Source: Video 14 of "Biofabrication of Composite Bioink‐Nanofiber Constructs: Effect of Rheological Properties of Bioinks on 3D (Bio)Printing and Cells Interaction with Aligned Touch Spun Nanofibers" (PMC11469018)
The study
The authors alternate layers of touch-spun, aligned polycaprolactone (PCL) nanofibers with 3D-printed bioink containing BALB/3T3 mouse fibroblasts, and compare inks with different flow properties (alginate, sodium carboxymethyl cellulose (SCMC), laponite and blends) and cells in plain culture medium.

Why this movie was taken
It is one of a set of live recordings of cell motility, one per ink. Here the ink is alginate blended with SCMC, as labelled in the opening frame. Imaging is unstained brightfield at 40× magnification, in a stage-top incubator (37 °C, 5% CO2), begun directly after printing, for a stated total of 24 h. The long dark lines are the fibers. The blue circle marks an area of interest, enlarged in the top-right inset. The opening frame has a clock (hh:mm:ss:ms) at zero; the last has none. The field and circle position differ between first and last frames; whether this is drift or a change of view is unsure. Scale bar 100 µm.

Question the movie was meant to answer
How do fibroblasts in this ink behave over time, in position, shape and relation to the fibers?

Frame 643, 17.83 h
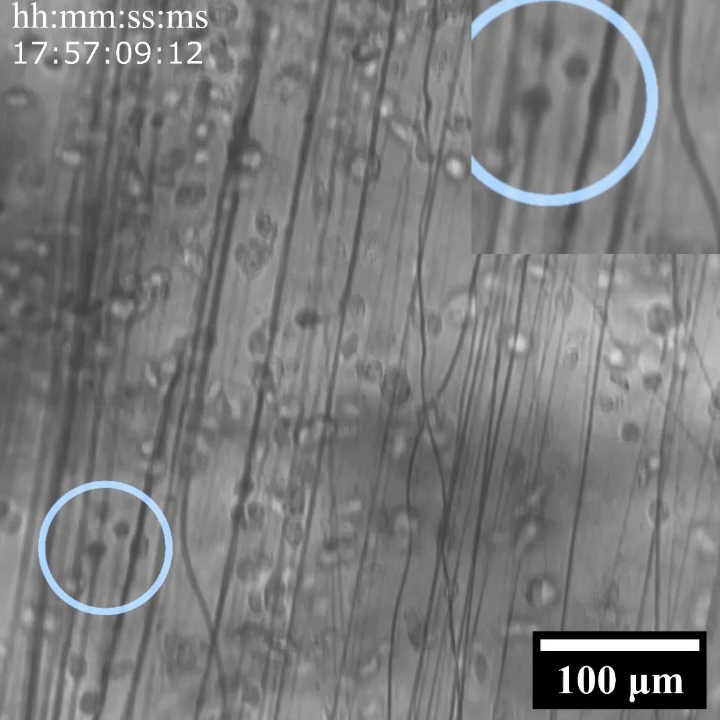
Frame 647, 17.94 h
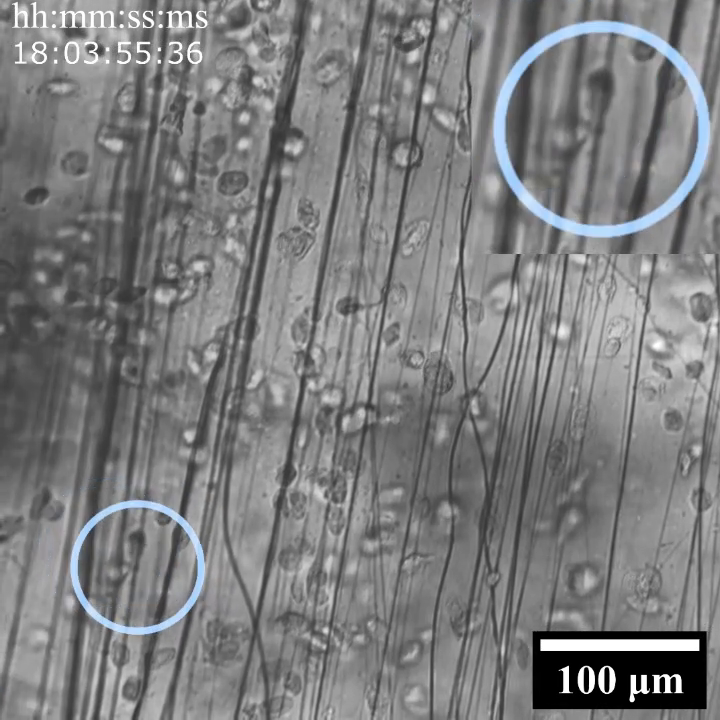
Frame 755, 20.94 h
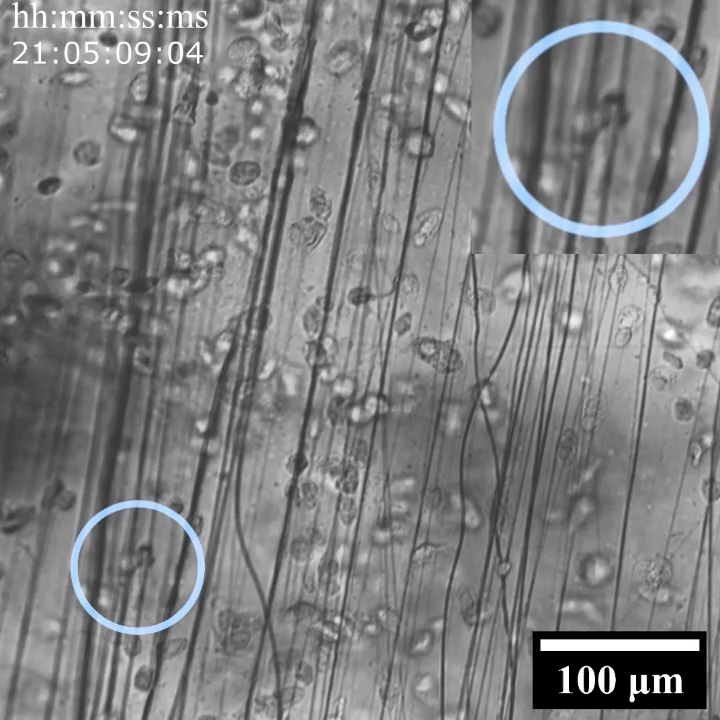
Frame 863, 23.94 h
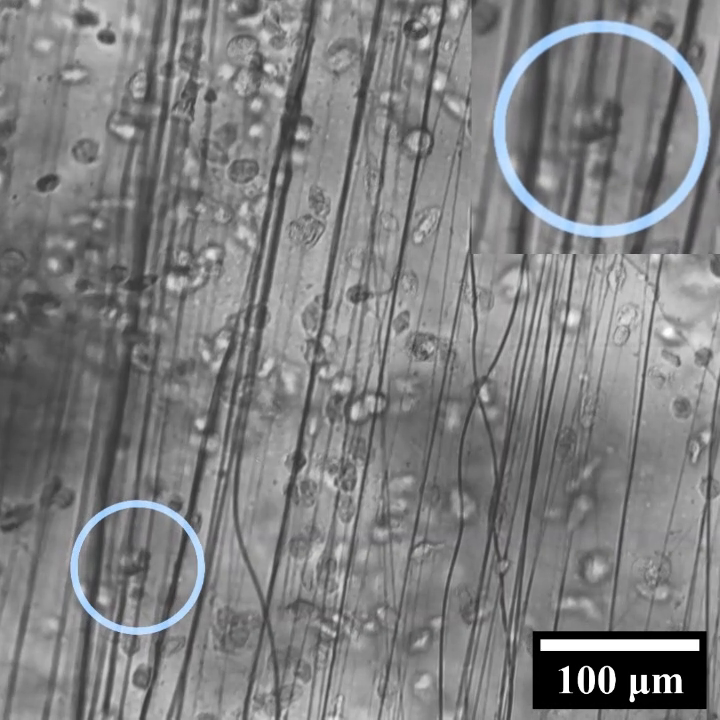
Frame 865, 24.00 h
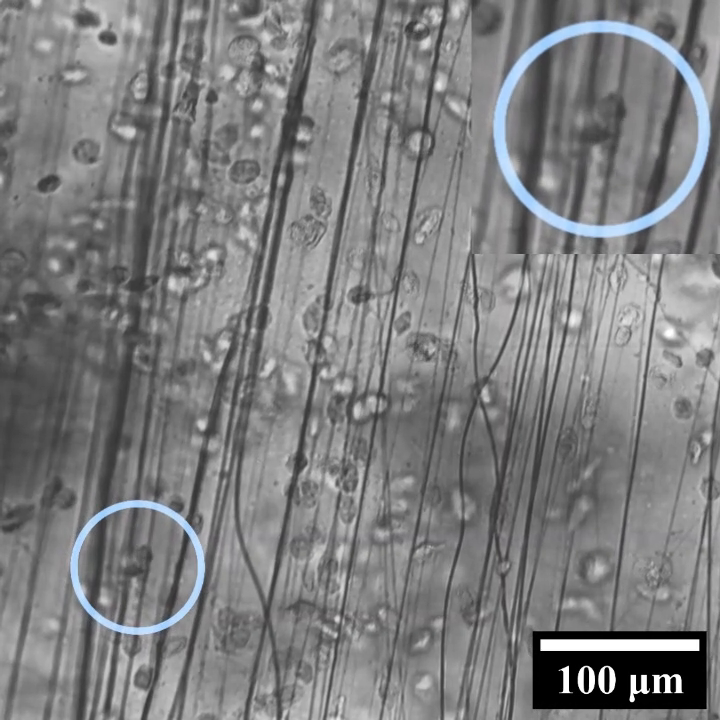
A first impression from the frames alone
Repeated extension and withdrawal of one long process, about two hours apart. Frames: a thin process about 25-40 µm long is out near 19.6 h, near 21.6 h and after 23.3 h, and is withdrawn in between, from nearly the same site and along the same track. The body is not pulled forward. Inference: a contractile cortex that repeatedly builds pressure, ejects and retracts a process would do this, as would repeated probing of a surface that never gives a grip. Three events in one cell cannot establish an oscillator, but the repeated track is unusual enough to measure.

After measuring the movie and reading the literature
One cell reaches alternately both ways along fiber
In one gel-printed fibroblast, a thin arm stretched down a plastic nanofiber three times about two hours apart, and in both gaps between these the cell stretched the opposite way, resembling the two-ended oscillation already described for cells confined to a line.

What is missing comes first. The alternation was measured in one cell, both ends were not traced in any other cell, and no label, perturbation or longer recording exists to test a cause.

What is seen: the circled fibroblast extends and withdraws a long beaded arm below its body three times, at about 19.6, 21.4-22.0 and 23.4-24 h. Peak reaches are about 25, 38 and 36 µm and the two intervals are 1.8 and 2.1 h. Off-track kymographs show only ring edges and slow drift, and no frames are duplicated. A bead or fiber drifting through focus is unlikely.

The first reader saw half of the behaviour. In 2 of 2 gaps the upper side extends instead, at 20.3-20.9 and 22.7-23.2 h. Upper and lower reach correlate at r = -0.68 and 2 of 81 circular shifts do as well, but the baselines for that trace were chosen after viewing the kymograph, so these numbers are partly circular. The ends also overlap at 21.8-21.9 h. The alternation rests on the montage and the whole-median kymograph. The body is not always left behind: at 19.4-19.6 h the dark mass moves about 15-20 µm down.

What is inferred: two opposed ends of one fiber-bound cell take turns. Pressure ejection gives no reason for an opposite extension in both gaps. Failed probing remains possible, and brightfield cannot exclude that the pale neighbour contributes an arm.

In the SCMC movie, 1 of 2 circled cells shuttles along its fiber axis at 16-21 h, irregularly, then stops; the other shows no comparable reversals. The laponite movie has almost no strongly active pixels, yet its mean activity exceeds the main movie's, so I draw no ink comparison. No cell was tracked in alginate, laponite or medium.

The paper says alginate cells "oscillate around the same point" (paraphrased) and that cells in viscous inks still oscillate on the spot. Fig 7c shows four arrowed stills of this cell without a trace or period. The nearest known result is the state with both ends oscillating on one-dimensional lanes, with shorter periods of 10-60 min and no fixed antiphase in the cells. Lane reversal of about 100 min is published for cancer cells, and 3T3 cells show two-ended cycles on a scale of minutes.

Verdict: the events are real in this cell, and they are a new case of a known kind. What is left as new is the slow pace on a nanofiber in a bioink, from two intervals.

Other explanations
1. Cortical pressure ejecting a bleb-like process (first reader): about 5%. For: same site repeatedly. Against: 25-38 µm, thin, beaded, out for tens of minutes, with an opposite extension in 2 of 2 gaps; untypical of blebs (established knowledge). No pressure, calcium or RhoA readout, so untested.
2. Repeated probing by one end that never grips (first reader's alternative), opposite extension coincidental: about 18%. For: little net advance in cycles 2-3; only 2 gaps counted; ends overlap at 21.8-21.9 h. Against: alternation in 2 of 2 gaps; mass moved at 19.5 h. Overlaps with the best explanation.
3. Two cells, the dark one and the pale neighbour, each contributing an arm: about 8%. For: brightfield cannot separate them. Against: one continuous track; pale blob nearly stationary.
4. Focus, drift or a fixed bead/fiber segment: about 2%. Against: off-track kymographs quiet, beads travel.

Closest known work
Nearest: PMC11062138 (opened), review of mesenchymal cells on 1D lanes: a spread state with both ends oscillating. MDA-MB-231 periods 10-60 min, in phase or without fixed phase; the Ron et al. model gives antiphase. Same: two opposed ends on a line. Left as new: a slower (about 2 h) alternation in one fibroblast on a nanofiber in a bioink.
PMC7153896 (opened): quasi-periodic pole-to-pole migration on short lanes, reversal about 100 min. Same timescale. Differs: printed lane ends, whole-cell transport, MDA-MB-231.
PMC9395190 (opened): 3T3 cells in cell-derived matrix, protrusion/retraction at both ends; contraction periods about 5-11 min, cytoplast reversal about 36 min. Differs in period and matrix.
PMC9982589 (opened): extension-retraction protrusion cycle of glioma cells on suspended fibers; no opposite-end alternation in the passages read.
PMC11469018 (source, opened): names oscillation on the spot.
PMC7374753 (not opened, abstract only): lateral protrusions of fibroblasts on fibers.

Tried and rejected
Identical or looped frames: none. Off-track drift and focus controls: no matching signal. Lower-tip trace before 19.5 h: discarded, registration drift. Circular-shift test: kept as description only, since baselines were chosen by eye. Period or spectral test: not run, too few cycles. Two-end traces of other cells, here or in other movies: not run. Left SCMC cell: focus jump at 17 h, then no comparable reversals. Activity map: mixed. Pixels above 0.6: main 5.9e-3, SCMC 9.2e-3, alginate 5.3e-3, laponite 2e-5; but mean activity is higher in laponite (0.120) than in main (0.101), so it is a coarse motility comparison sensitive to contrast and drift, and it does not test alternation. Medium movie too crowded. Searches for cortical-pressure oscillations and 3T3 protrusion fluctuations: nothing relevant.

